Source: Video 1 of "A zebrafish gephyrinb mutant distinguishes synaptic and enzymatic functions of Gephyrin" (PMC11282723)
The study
Gephyrin is a protein linked to clustering of glycine receptors at inhibitory synapses and also needed to make the molybdenum cofactor. Zebrafish have two gephyrin genes, gphna and gphnb. The authors made a gphnb mutant (vo84) and examined its survival, enzyme activity, behaviour and spinal cord.

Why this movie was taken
It is the wild-type (WT) reference for a test of spontaneous coiling, defined in the paper as side-to-side alternating muscle contractions; a companion movie shows a homozygous mutant. A single WT animal at 1 day post-fertilization is filmed, with no stimulus described. Embryos came from a cross of heterozygous parents and were genotyped after filming. There is one panel, in greyscale, with no fluorescent marker; the methods say brightfield, although the background here is dark. Recording was at 40 Hz for 1 min per embryo; this clip has 101 frames, with a printed clock from 0 to 2500 ms (about 25 ms per frame). No scale is given.

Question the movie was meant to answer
Does the wild-type animal move spontaneously during the recording, and if so, when, in which directions and how often?

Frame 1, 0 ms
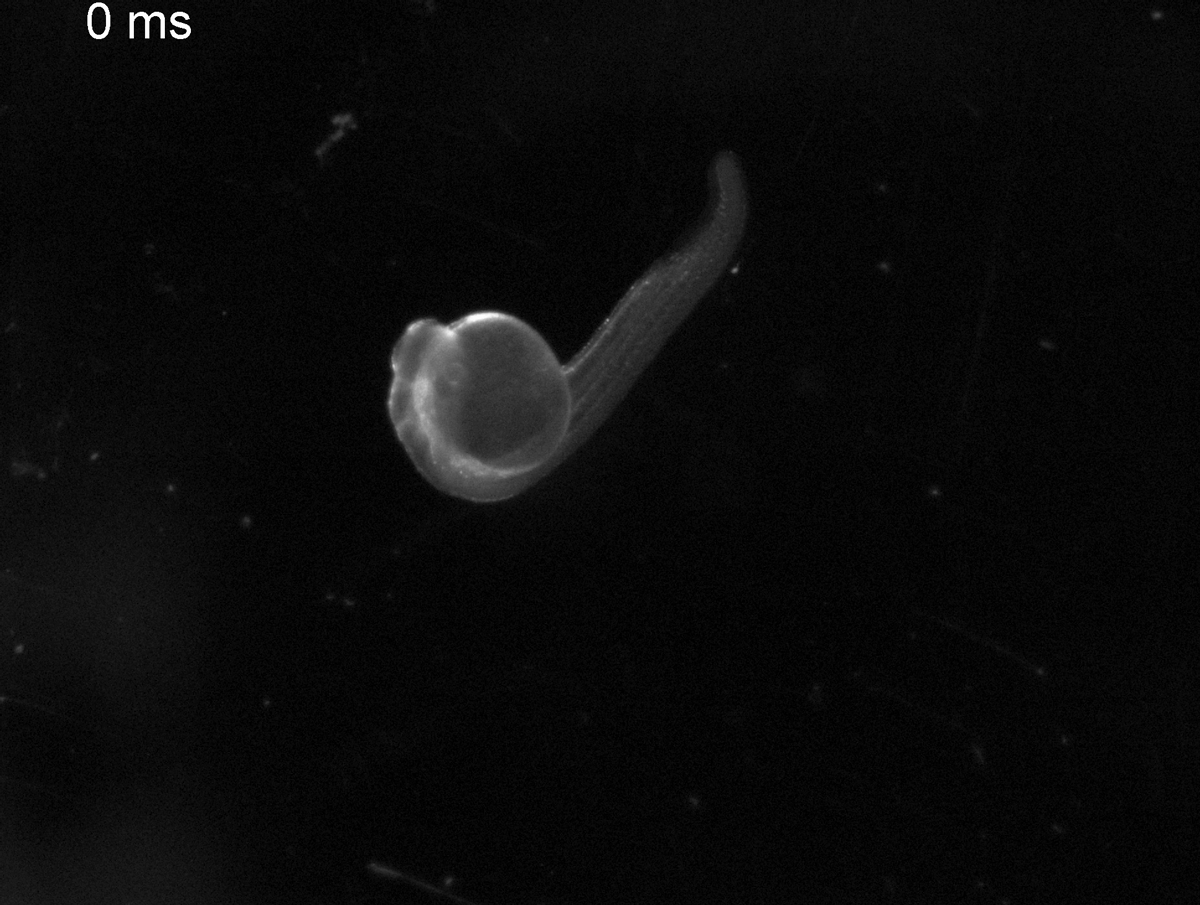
The system is the young spinal motor circuit of a zebrafish embryo and the trunk muscle it drives. At 1 day post-fertilization the head still wraps around the yolk, while the trunk and tail have lifted free. Along them, the faint lengthwise texture probably reflects the axial tissues, where segmental muscle flanks the notochord and spinal cord.

From other work, coiling at this age arises within the spinal cord: pacemaker interneurons electrically coupled to motor neurons depolarize together periodically, and one side's muscle contracts and bends the tail (PMC8492062). Crossing glycinergic neurons signal to the opposite side at the same time. Blocking glycine does not stop spontaneous coiling but can add extra coils (PMC4179717, PMC8492062), while glycine receptor mutants contract both sides together when touched (PMC4925712). Gephyrin helps cluster these receptors, so side-to-side alternation and coil number are indirect readouts of this signal. This wild-type animal sets the reference for the gphnb mutant.

At present the embryo looks uncoiled and probably between bouts: its tail extends away from the yolk, with only the tip curving gently ventrally, which may be resting posture. One frame cannot exclude the start or end of a movement. Because the embryo is seen largely from its side, left and right bends may carry the tail toward or away from the viewer and appear as foreshortening or body roll.

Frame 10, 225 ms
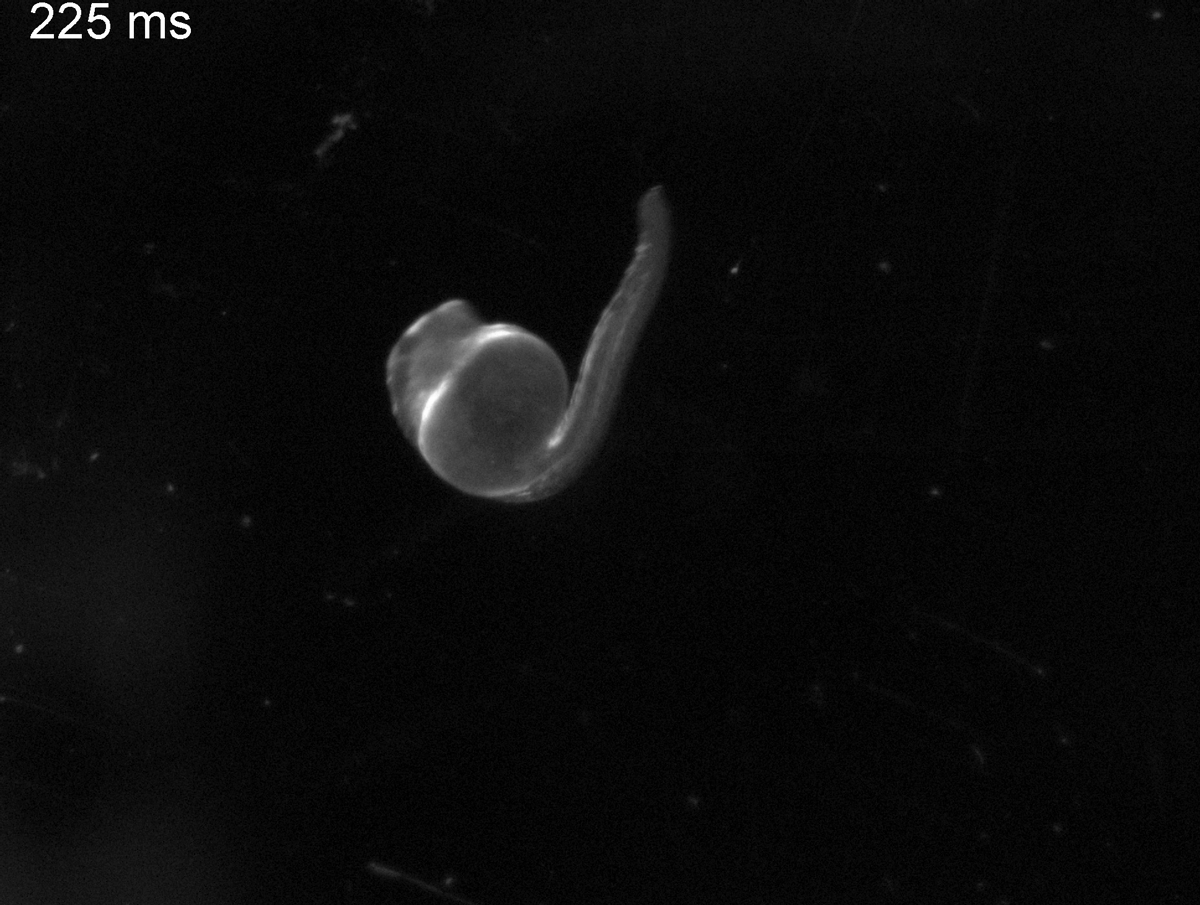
The spinal circuit has begun a spontaneous contraction: muscle is bending the trunk and swinging the tail toward the head. The embryo held its posture until about 100 ms, which supports the earlier reading of rest. The tail is moving by 125 ms and speeds up with every step, and by 200 to 225 ms the trunk bends sharply where it leaves the yolk, while most of the tail beyond stays fairly straight. The bend therefore appears strongest in the anterior trunk so far.

The whole body also rolls: the head presents a different face beside the yolk and the trunk looks narrower, as if turning from its broad flank toward its edge. A sideways bend in an unrestrained embryo could cause this roll, so the apparent direction mixes bending with rotation, and I cannot yet assign left or right.

Underneath, motor neurons on one side are probably firing together. From other work, crossing glycinergic neurons send bursts to the other side's motor neurons during a coil; these are depolarizing at this age, yet that side does not contract (PMC8492062, PMC4179717). The trunk bends without obvious shortening, which fits one-sided contraction, but this first bend cannot test alternation.

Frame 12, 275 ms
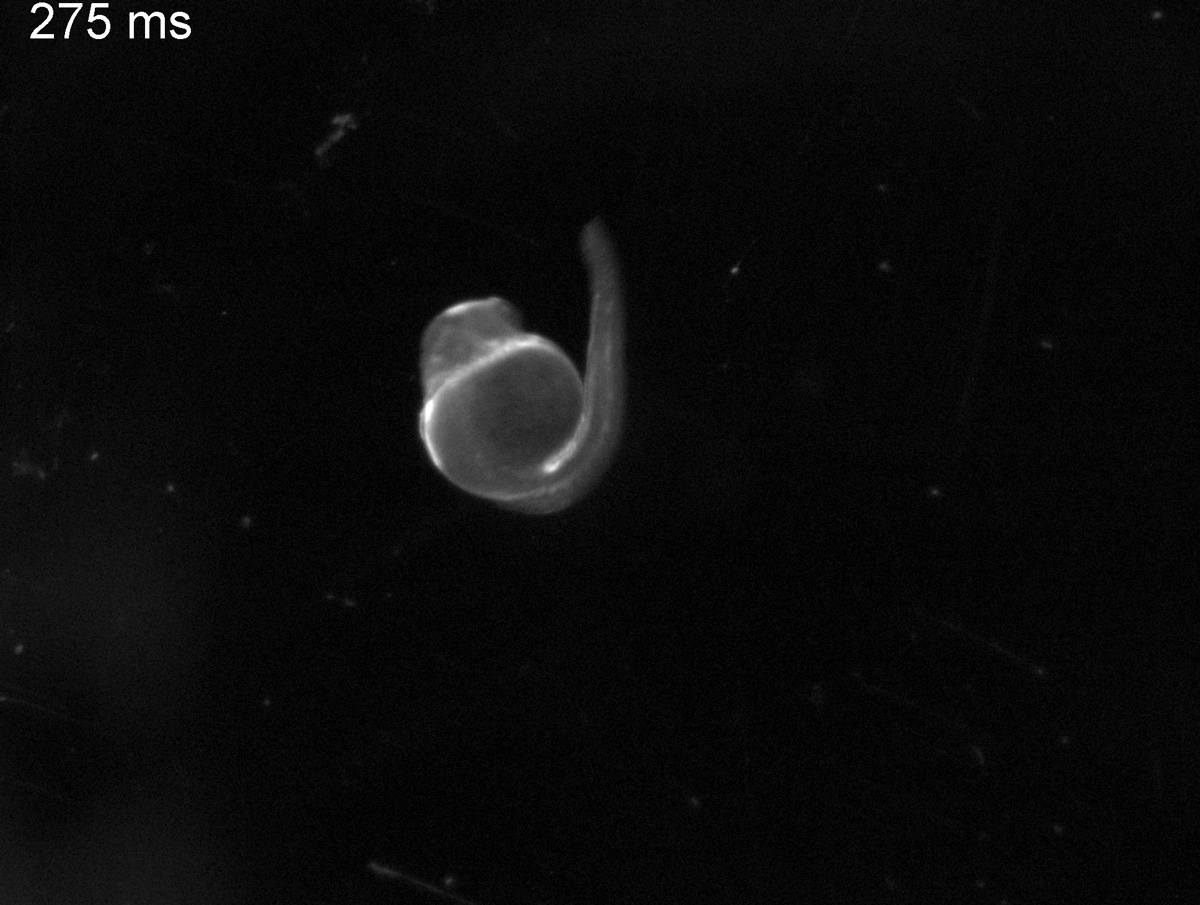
The first contraction is still building: trunk muscle keeps bending the body, closing the gap between tail and head. The tail swings toward the head while the head and yolk turn the opposite way to meet it. These opposing turns show true bending, because a rigid roll of the embryo would carry both ends the same way. They also fit a free body, in which muscle pulling the tail round turns the heavy yolk and head back in reaction.

The bend now hugs the yolk more closely, and the tail beyond stays fairly straight except for its tip, which leans toward the head. The tail moves at least as far in the second 25 ms as in the first, so the coil has not yet peaked.

Motor neurons on the contracting side are probably still depolarized together, keeping the muscle in tension. Nothing has reversed yet, so alternation remains untested, and the continuing roll still hides which side is active.

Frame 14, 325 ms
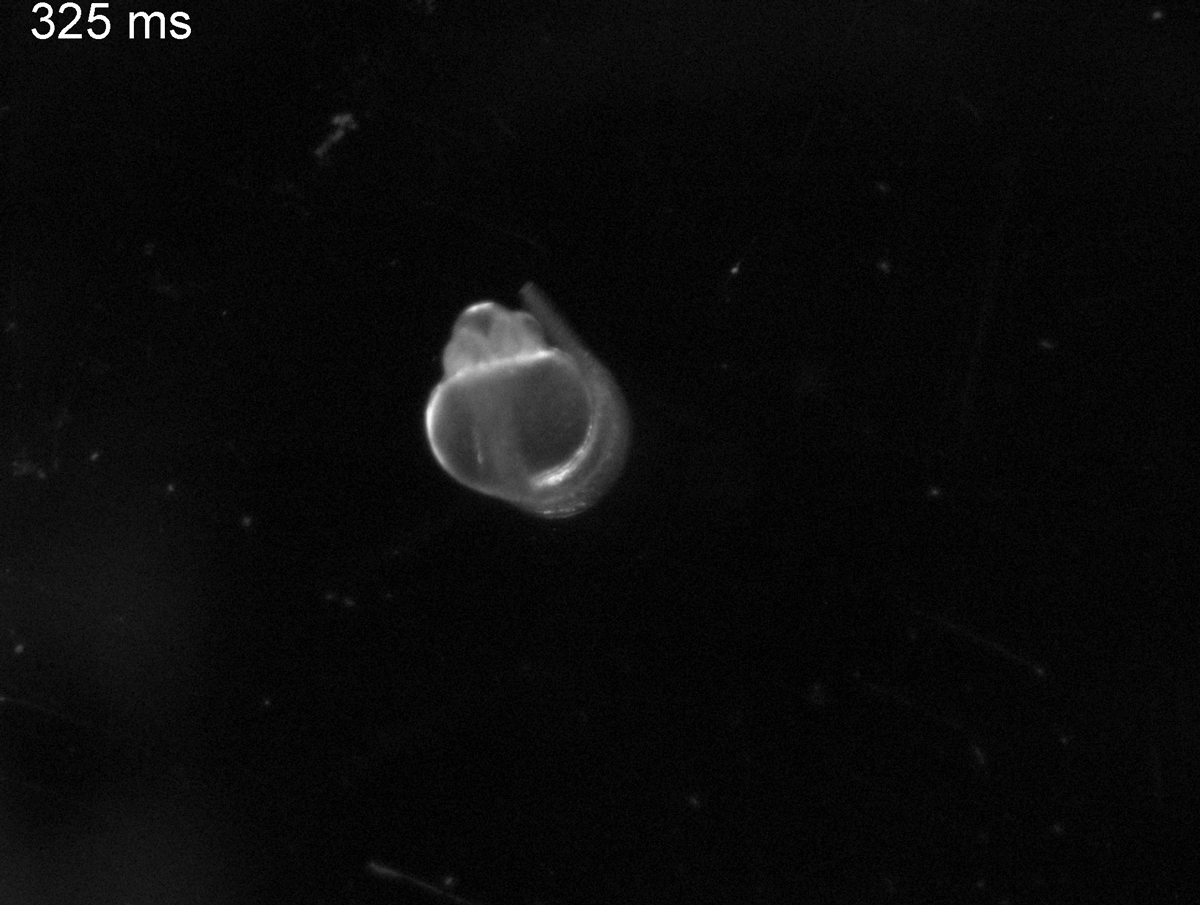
The first coil is nearing full wrap: trunk muscle has pulled the tail around the yolk until its tip lies beside the head. The bend now reaches farther tailward, with more of the trunk curving around the yolk while the last part of the tail stays nearly straight. More posterior muscle segments may be shortening, though the trunk could also be wrapping passively against the yolk.

The roll has brought paired lobes of the head into view, so the embryo is no longer seen from its flank. The yolk's edge runs unbroken in front of the head and trunk base, and the body axis shows only as a faint pale band through the yolk, so the belly side probably faces us. The trunk therefore bends sideways and is not curling ventrally. It bends toward the flank that faced away from us at rest, which would be the animal's left if the image is not mirrored.

The tail tip still advances in both 25 ms steps, by about a third of the yolk's width each, slightly less in the second. Motor drive to one side has probably persisted, or tension is outlasting it. Without reversal, alternation remains untested.

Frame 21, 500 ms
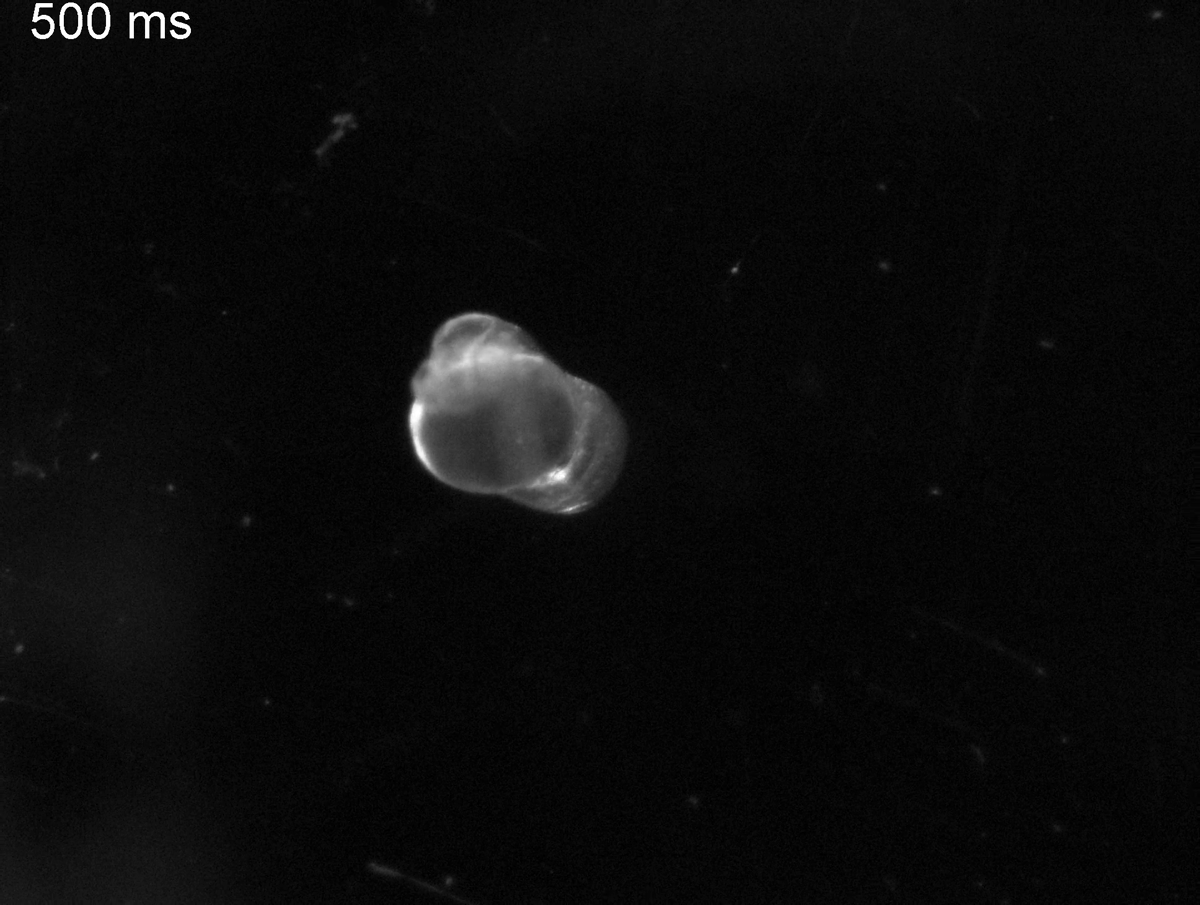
The first coil has reached its tightest visible form, and the embryo is holding it rather than springing open. By 350 ms the tail tip has left its place beside the head, and it stays out of sight through 500 ms, probably behind the head or yolk. Further bending, body roll or both could have hidden it. The trunk stays looped closely against the yolk, with no clear uncoiling.

Fast swinging has given way to a slower roll in the same sense: the pale band of the body axis drifts across the yolk toward the looped trunk, and the loop's tailward part slips from view. A rounded, thin-walled, dark-centred contour enlarges on the outer edge of the head, more likely a fluid-filled brain ventricle than an eye. The flank toward which the trunk bends is therefore beginning to turn toward us.

In other work, the periodic depolarizations behind coiling last hundreds of milliseconds (PMC8492062), so sustained motor drive could hold this bend. Slow muscle relaxation or an early uncoiling hidden behind the yolk could look similar. Neither a return to rest nor an opposite bend is visible, so alternation remains untested.

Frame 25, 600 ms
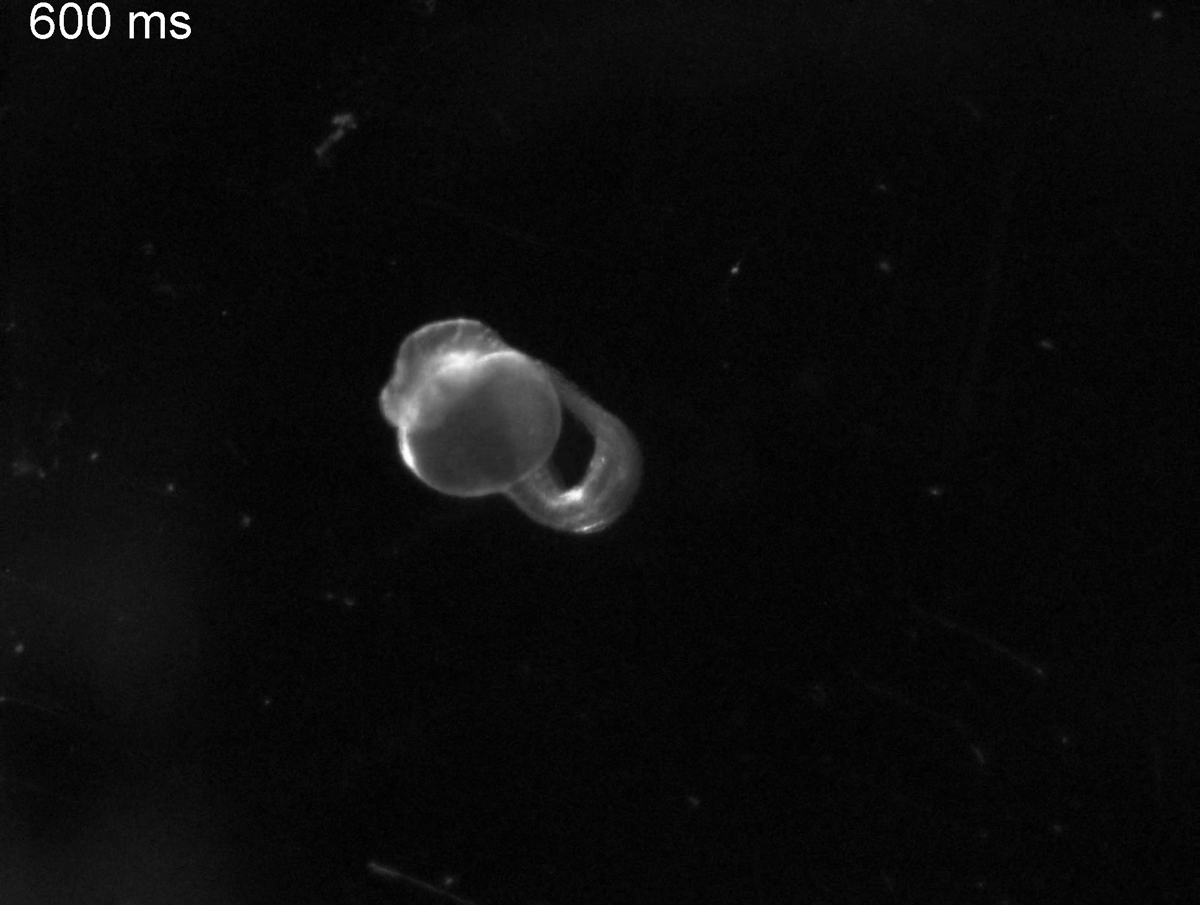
The first coil has begun to loosen: the trunk is easing away from the yolk, still bent in a loop. A slit opens between trunk and yolk by 525 ms and widens in each later frame, as the head and yolk shift one way and the crest of the loop moves slightly the other. Turning of the loop toward the viewer could add to the gap, since the head is still rolling, but this steady separation makes real uncoiling more likely.

This opening is gradual, unlike the fast swing that closed the coil. Motor drive to the contracted side has probably waned, letting muscle relax while the stretched opposite flank and stiff notochord push the body straighter. Early contraction on the other side would also open the loop, so its cause is uncertain.

The tail tip remains hidden, probably behind the yolk or head. The body has not yet straightened or bent the opposite way, so alternation is still untested.

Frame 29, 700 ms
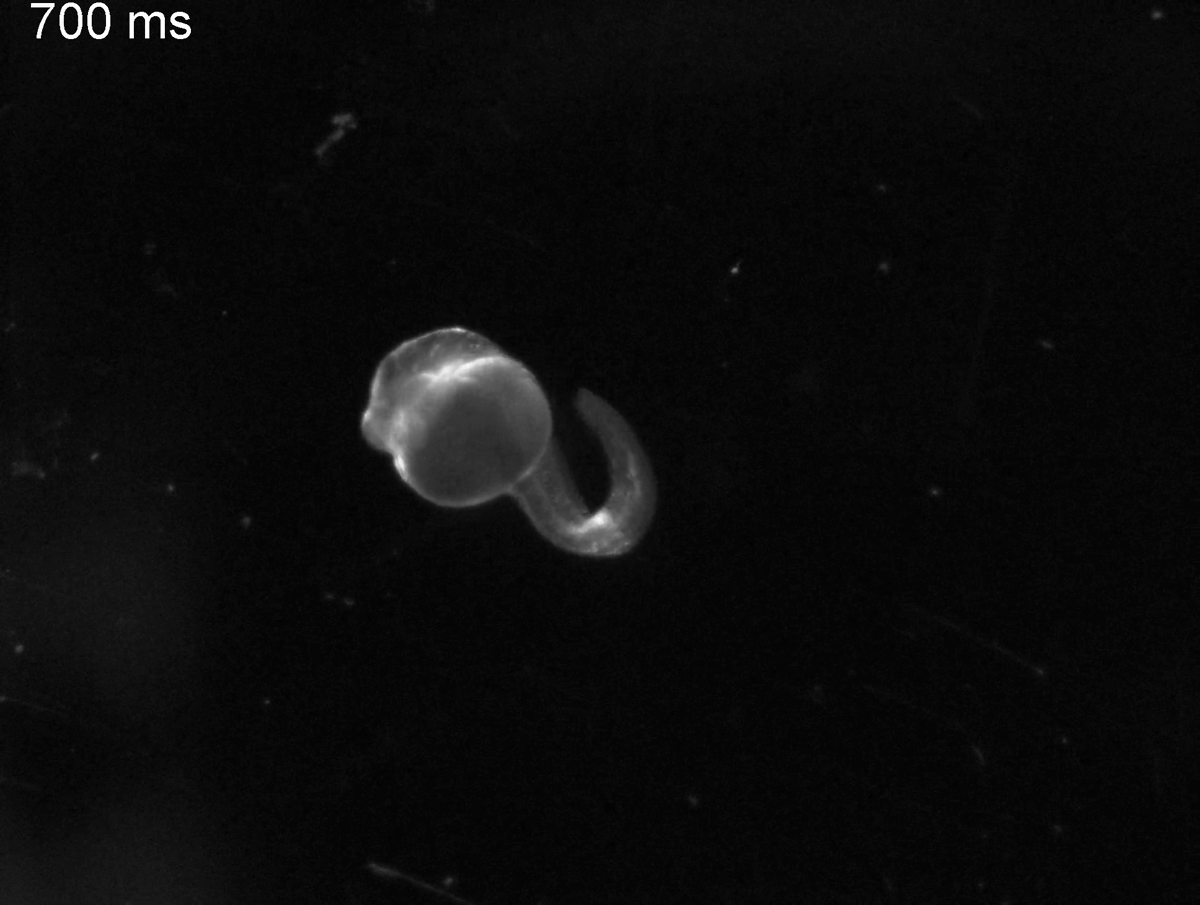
The first coil is clearly unwinding: the tail slides out from its hiding place behind the yolk, its tip showing at the yolk's edge by about 650 ms and standing free of it by 700 ms. The gap between tail tip and yolk keeps widening, so the earlier opening was real uncoiling, not only a turn of the loop toward the viewer.

The trunk just beyond the yolk now runs fairly straight, while the tail still hooks back toward the head around a bend farther along. Because the bend began at the yolk, anterior muscle may be relaxing before posterior muscle, though body roll could exaggerate this difference.

The release is slower than the initial swing: the freed tip moves about a seventh of the yolk's width per 25 ms, against about a third at the height of closing. This fits fading motor drive and elastic recoil, though weak contraction of the opposite flank is not excluded. The body keeps what appears to be the same bend, so alternation is still untested.

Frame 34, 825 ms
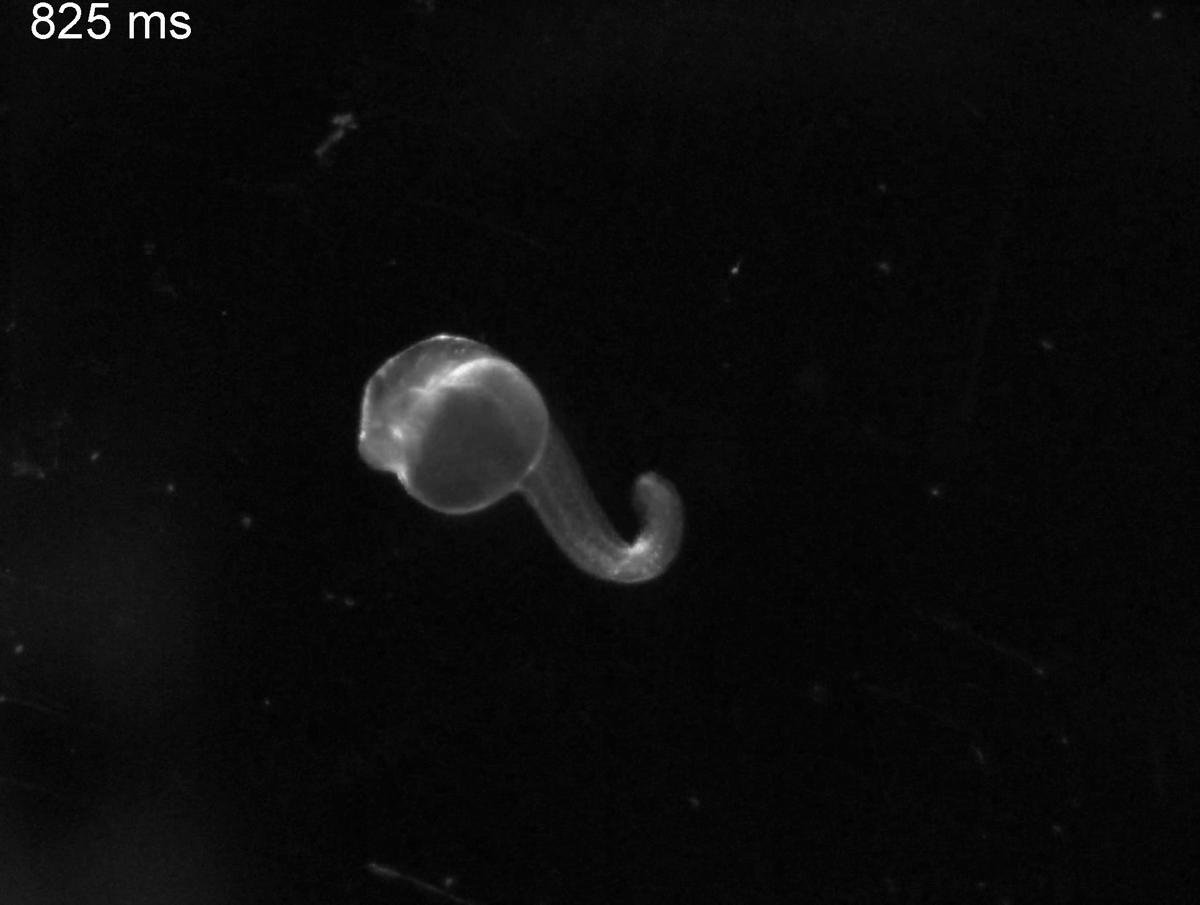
The embryo keeps uncoiling from front to back: the straight part of the trunk lengthens away from the yolk, and the remaining bend shifts tailward until only the last part of the tail is hooked. The tail tip draws steadily away from the head and yolk, with no sudden jump. This strengthens the earlier suggestion that anterior muscle lets go before posterior muscle, although some of the hook's shortening could be the tail tipping toward or away from the viewer as the body rolls slightly.

In other work, the pacemaker neurons proposed to drive coiling lie toward the front of the spinal cord (PMC8492062); whether anterior segments are also released first is a guess. Water drag could add to the pattern, because a tail pushed straight from its base would leave its tip trailing in a hook. Fading drive with elastic recoil still explains this pace, but weak contraction of the opposite flank near the yolk is possible. The hook still faces the same way, so no opposite coil is visible and alternation remains untested.

